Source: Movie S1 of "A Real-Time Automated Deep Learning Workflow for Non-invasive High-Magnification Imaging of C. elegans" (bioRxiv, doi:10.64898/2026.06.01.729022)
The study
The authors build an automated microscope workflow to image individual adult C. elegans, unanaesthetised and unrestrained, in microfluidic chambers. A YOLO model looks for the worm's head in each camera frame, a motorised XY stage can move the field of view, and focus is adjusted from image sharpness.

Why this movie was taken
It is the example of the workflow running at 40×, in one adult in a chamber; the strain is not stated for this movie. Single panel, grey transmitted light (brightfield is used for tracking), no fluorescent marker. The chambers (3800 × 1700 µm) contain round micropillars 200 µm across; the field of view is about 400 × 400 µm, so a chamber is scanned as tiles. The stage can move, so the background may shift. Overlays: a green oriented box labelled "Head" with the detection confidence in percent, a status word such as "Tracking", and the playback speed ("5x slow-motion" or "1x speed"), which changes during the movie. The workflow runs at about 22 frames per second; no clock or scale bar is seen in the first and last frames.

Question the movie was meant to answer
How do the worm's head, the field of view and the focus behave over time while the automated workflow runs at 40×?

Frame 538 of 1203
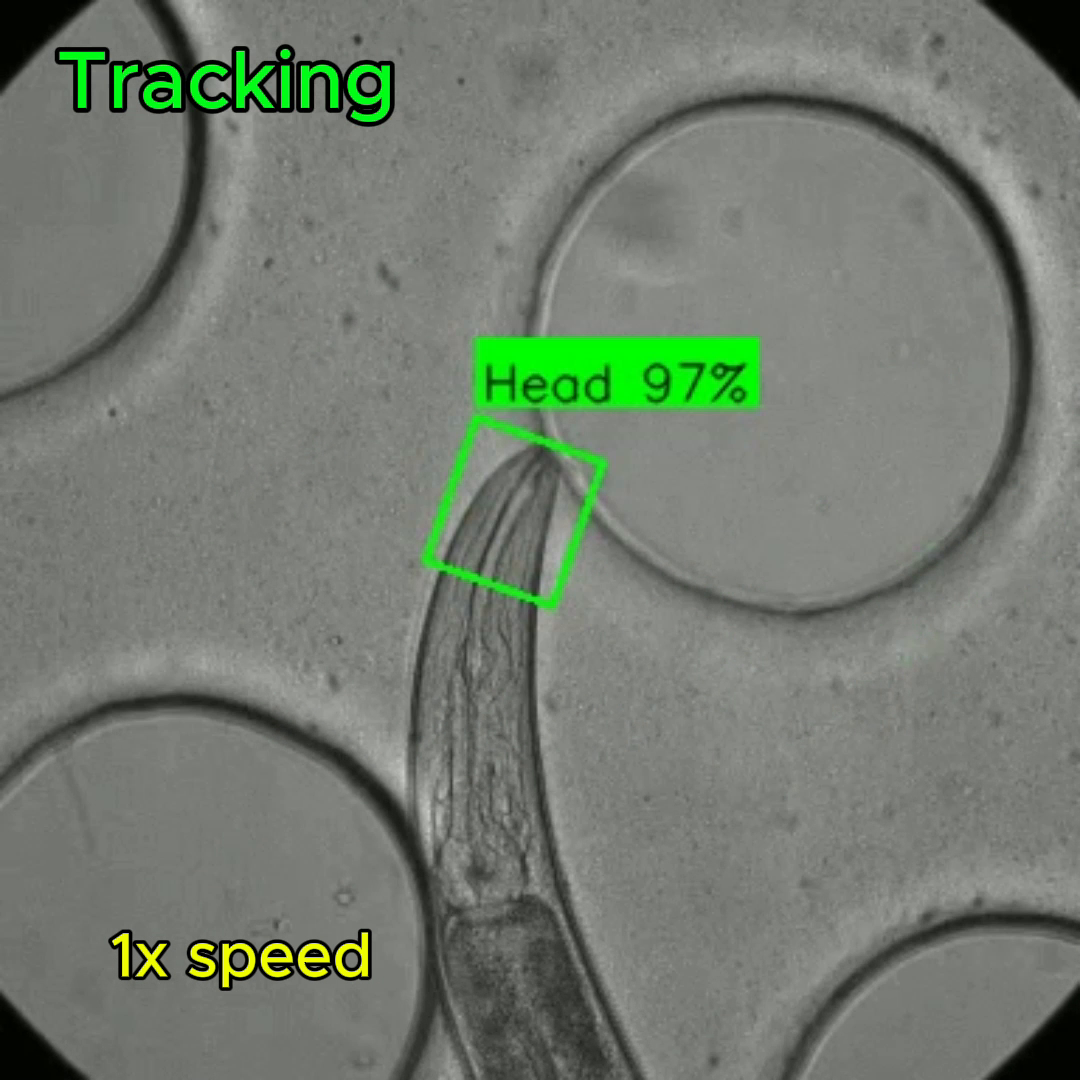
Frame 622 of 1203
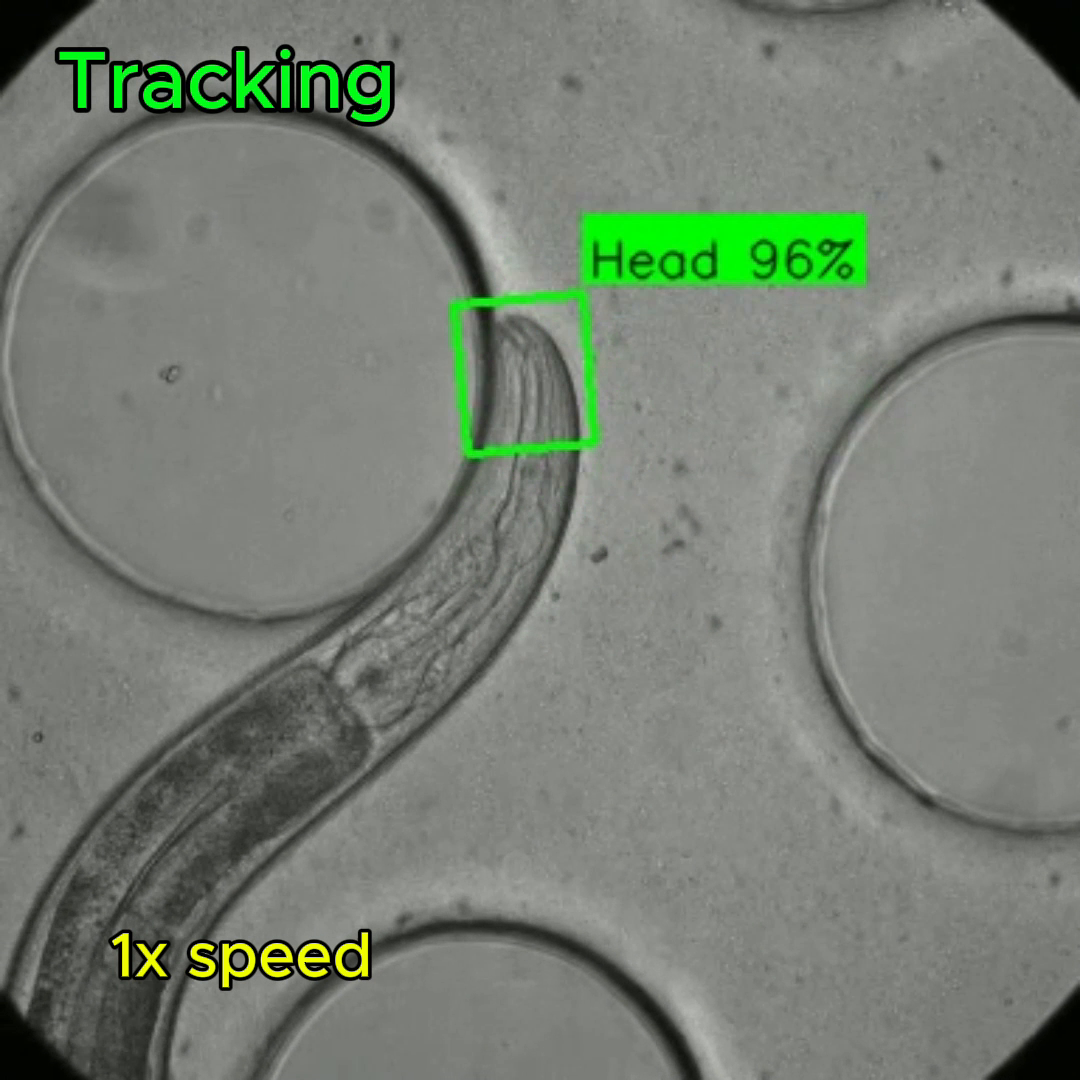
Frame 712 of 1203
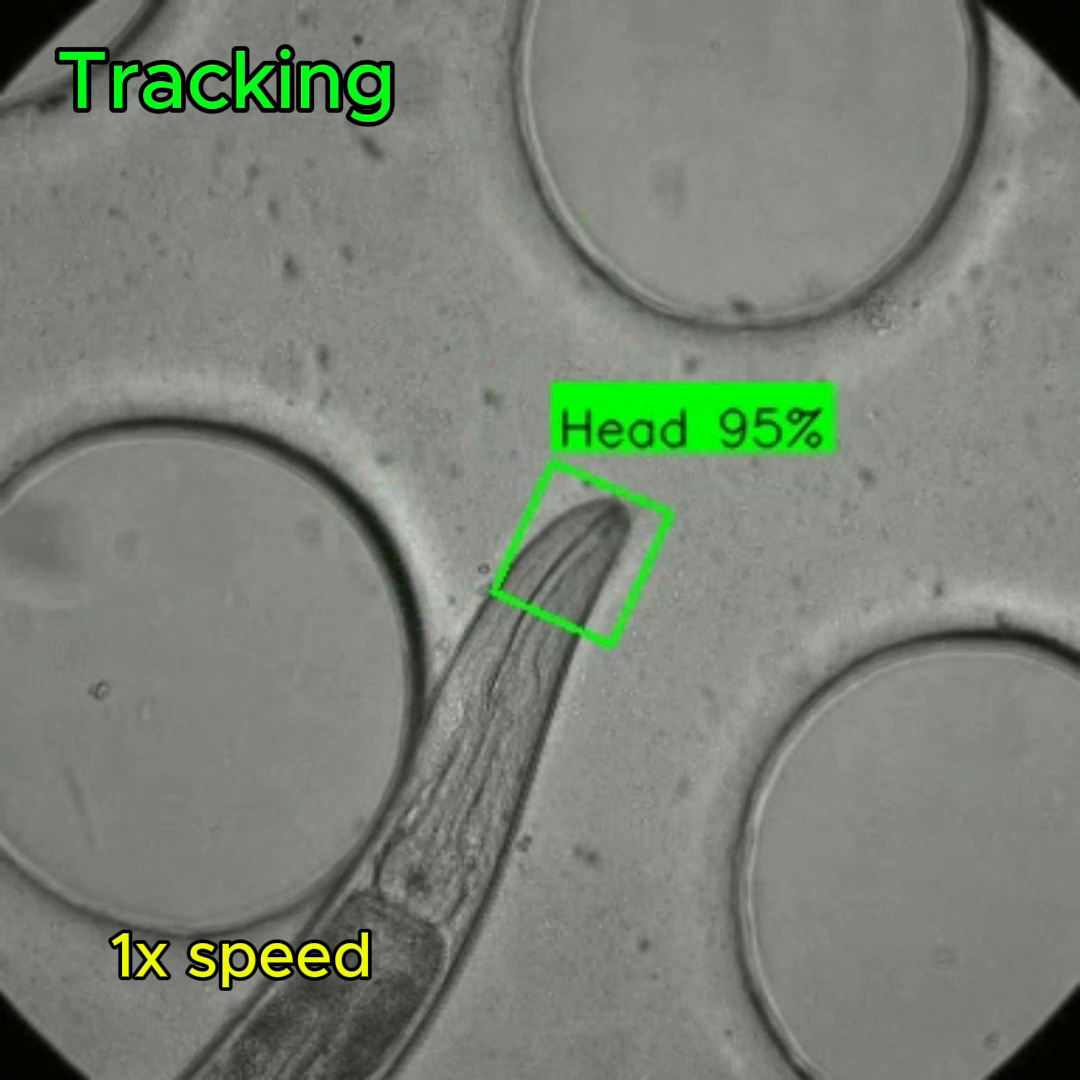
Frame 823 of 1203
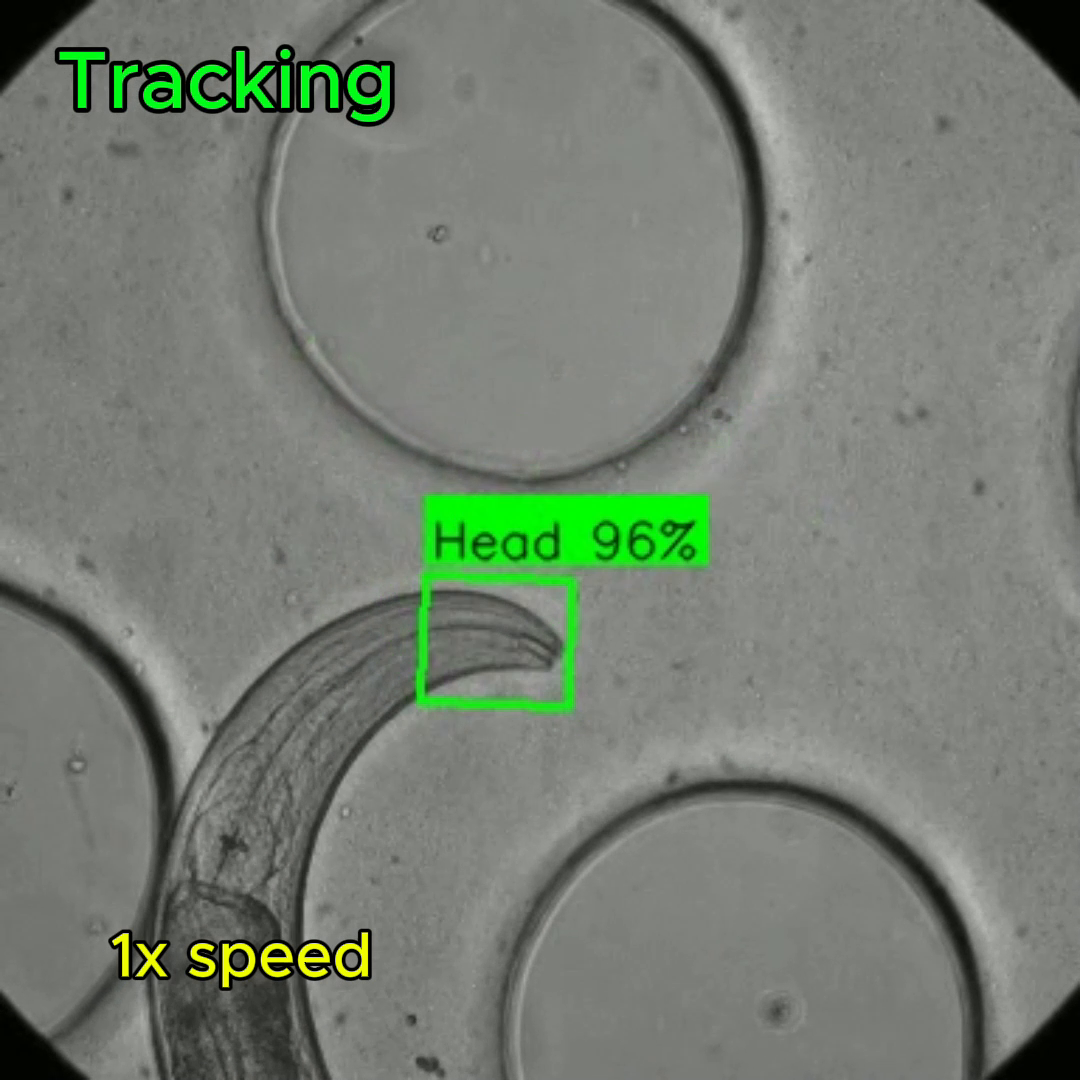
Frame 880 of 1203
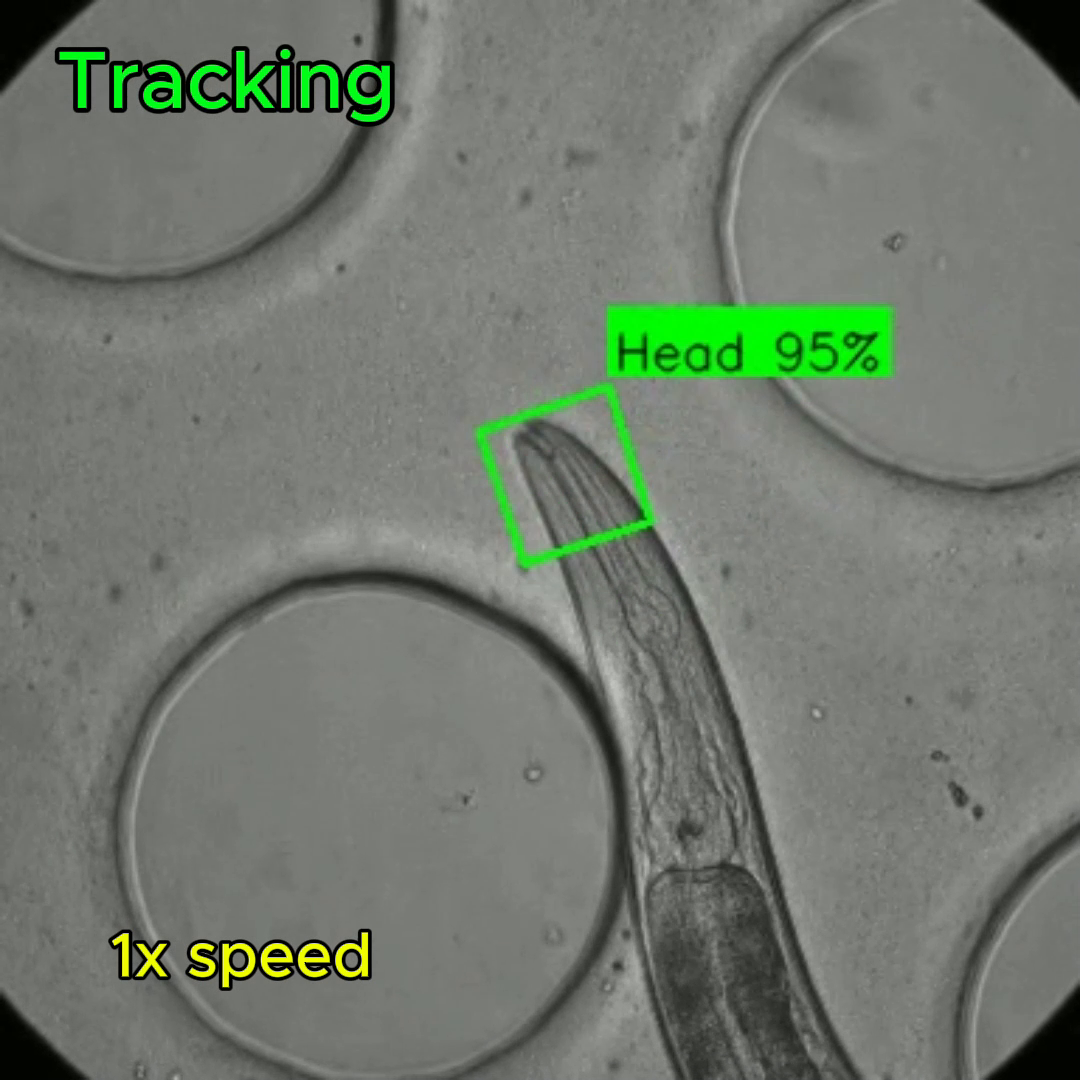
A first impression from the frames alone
The worm alternates left-right-left-right between the same two exits instead of reaching new gaps. Seen: small marks inside the pillars identify them. The post curled over at 206-515 has a speck offset to one side, and the same mark reappears at 880-995. The post met by the nose at 538 has a speck and a smudge, and reappears at 618-686, 789-858 and 1063-1201. The front end therefore visits one side (206-515), the other (618-755), the first again (880-926) and the second again (1063-1201). This corrects the notes: the second back-up, bend and run (by 1021) led back to a gap already explored, around a post already passed. Established: worms dwell locally by combining reversals and head turns. Inference: the trunk stays between two posts while the front samples both exits in turn. This could be local search, spontaneous alternation, or a posterior that fails to follow.

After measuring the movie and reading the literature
Worm revisits the same two gaps between posts
In one short clip a worm kept backing into the same triangle of three posts and pushing its head out through one or other of the same two gaps (left, right, right, left, right), an order that a coin toss would easily give.

The tests that would decide between a rule and chance cannot be run here: there is one worm with four gap choices, its rear is off-screen, and nothing identifies what triggers its reversals.

What is there is clear. I registered the still epochs of Movie S1 on specks inside the pillars and on debris, masking rims because the lattice repeats. Matches between early and late epochs agree within 6 px, so the posts seen at 515, 538 and 1021 (A, B, C) are the ones that return later. On that map the head goes out left between A and B (487-580), right between B and C (592-781), inside (784-829), right (832-862), left (874-985) and right to the end. Five of five visits use the same two gaps. The order is L,R,R,L,R: three switches and one repeat, which a coin equals or beats 31% of the time. The first reader's strict alternation is therefore too strong, while the return to explored gaps is right.

The trunk stays threaded between A and C but slides 233-252 um. At 4 of 4 transitions its typical position is further back than at any sampled moment of the preceding visit, and in 3 of 4 also of the following one. Some measurements point the other way. Two transitions have only two or three trunk samples. Passing through the triangle is forced by post B. Left visits are shallow, and head reach is only weakly tied to trunk advance, so leftward excursions may be largely head and neck swings.

Movie S2 shows one whole worm. Its tail slides 189 px along the track and back, and head position follows it (rho -0.95, 0 of 53 circular shifts as strong). Shuttling thus repeats. Alternation does not: the one scoreable choice is the same right gap, and 0 of 69 sampled frames are beyond the left line.

I conclude that this is ordinary local movement: short reversals and forward runs, with the head bend at restart picking the gap. That the S1 rear moves likewise, and that the choice is unbiased, are inferences. Short spontaneous reversals in pillar chips are described in PMC7530743 and random reorientation in local search in PMC12310198; only this mapped sequence is left as new. The source paper uses the clip to show tracking and plots no path or gap choice in any of its six figures or text. Untrained alternation stays possible at about 4%; it needs many worms, whole-body views and comparison with shuffled choices.

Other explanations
(1) Spontaneous alternation with memory of the last exit: about 4%. For: 3 of 4 choices switch. Against: 1 of 4 repeats (2 of 5 if frame 946 counts), chance probability 0.31, and the one scoreable S2 choice is a repeat. The needed test, many choices against shuffled order, cannot be run here.

(2) Head and neck swings on a fixed trunk, or a rear that does not follow: about 10%. For: left visits are shallow and the S1 rear is off-screen. Against: the intestine front slides 233-252 um and the S2 tail slides.

(3) Mechanical bias from post contact or body width as sole cause: about 5%. For: nose contact with B at 538 and 859. Not tested quantitatively.

(4) Stage-jump, lattice-alias or splice artefact: <1% for the path. A cut at the 5x/1x change near 487 is not excluded; dropping everything before it changes no visit after 487.

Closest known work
Nearest opened: PMC7530743, NemaLife (passages). Same: adult worms in a pillar chip, with spontaneous reversals described as short episodes between forward bouts. Differs: square lattice of 40-60 um pillars, no gap sequence in the passages read. Left as new: only this one worm's mapped L,R,R,L,R sequence.

PMC2430527 (passages): worms weave through agar posts, fast and directed at 425-475 um spacing; no gap choice in the passages read.

PMC12310198 (passages): local search off food as stochastic reorientation without states; same class of explanation, no posts.

PMC10084024 (passages): commentary on T-maze learning, a turning bias after food; trained choice, not free repeated choice.

PMC6325537 and PMC4653917 (not opened; search openings only): head sweeps and reversal-turn choices.

Searches in checks returned no paper on spontaneous gap alternation in worms; the search covers titles and abstracts only.

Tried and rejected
Frame-to-frame chaining failed at large stage jumps by lattice aliasing; replaced by epoch registration with rims masked. Hough circles missed many pillars and gave only approximate post centres. The first chaining script gave no output. The first S2 head tracker lost the blurred head; redone in a check. My earlier reading of S2 as three separate right-hand visits was rejected: scored against the post lines, the head at 330 is still beyond the right line, leaving two visits and one choice. A first Spearman test on an incomplete sample (-0.89) was replaced by all 69 samples with circular shifts. In a check the S1 switch test used hand-widened windows and the script then crashed; rerun with strict intervals in a check. In a check, S1 head side correlates with trunk depth (rho 0.63), but distance to either side barely does (0.25; within right visits 0.14), so head reach in S1 is not simply trunk advance.

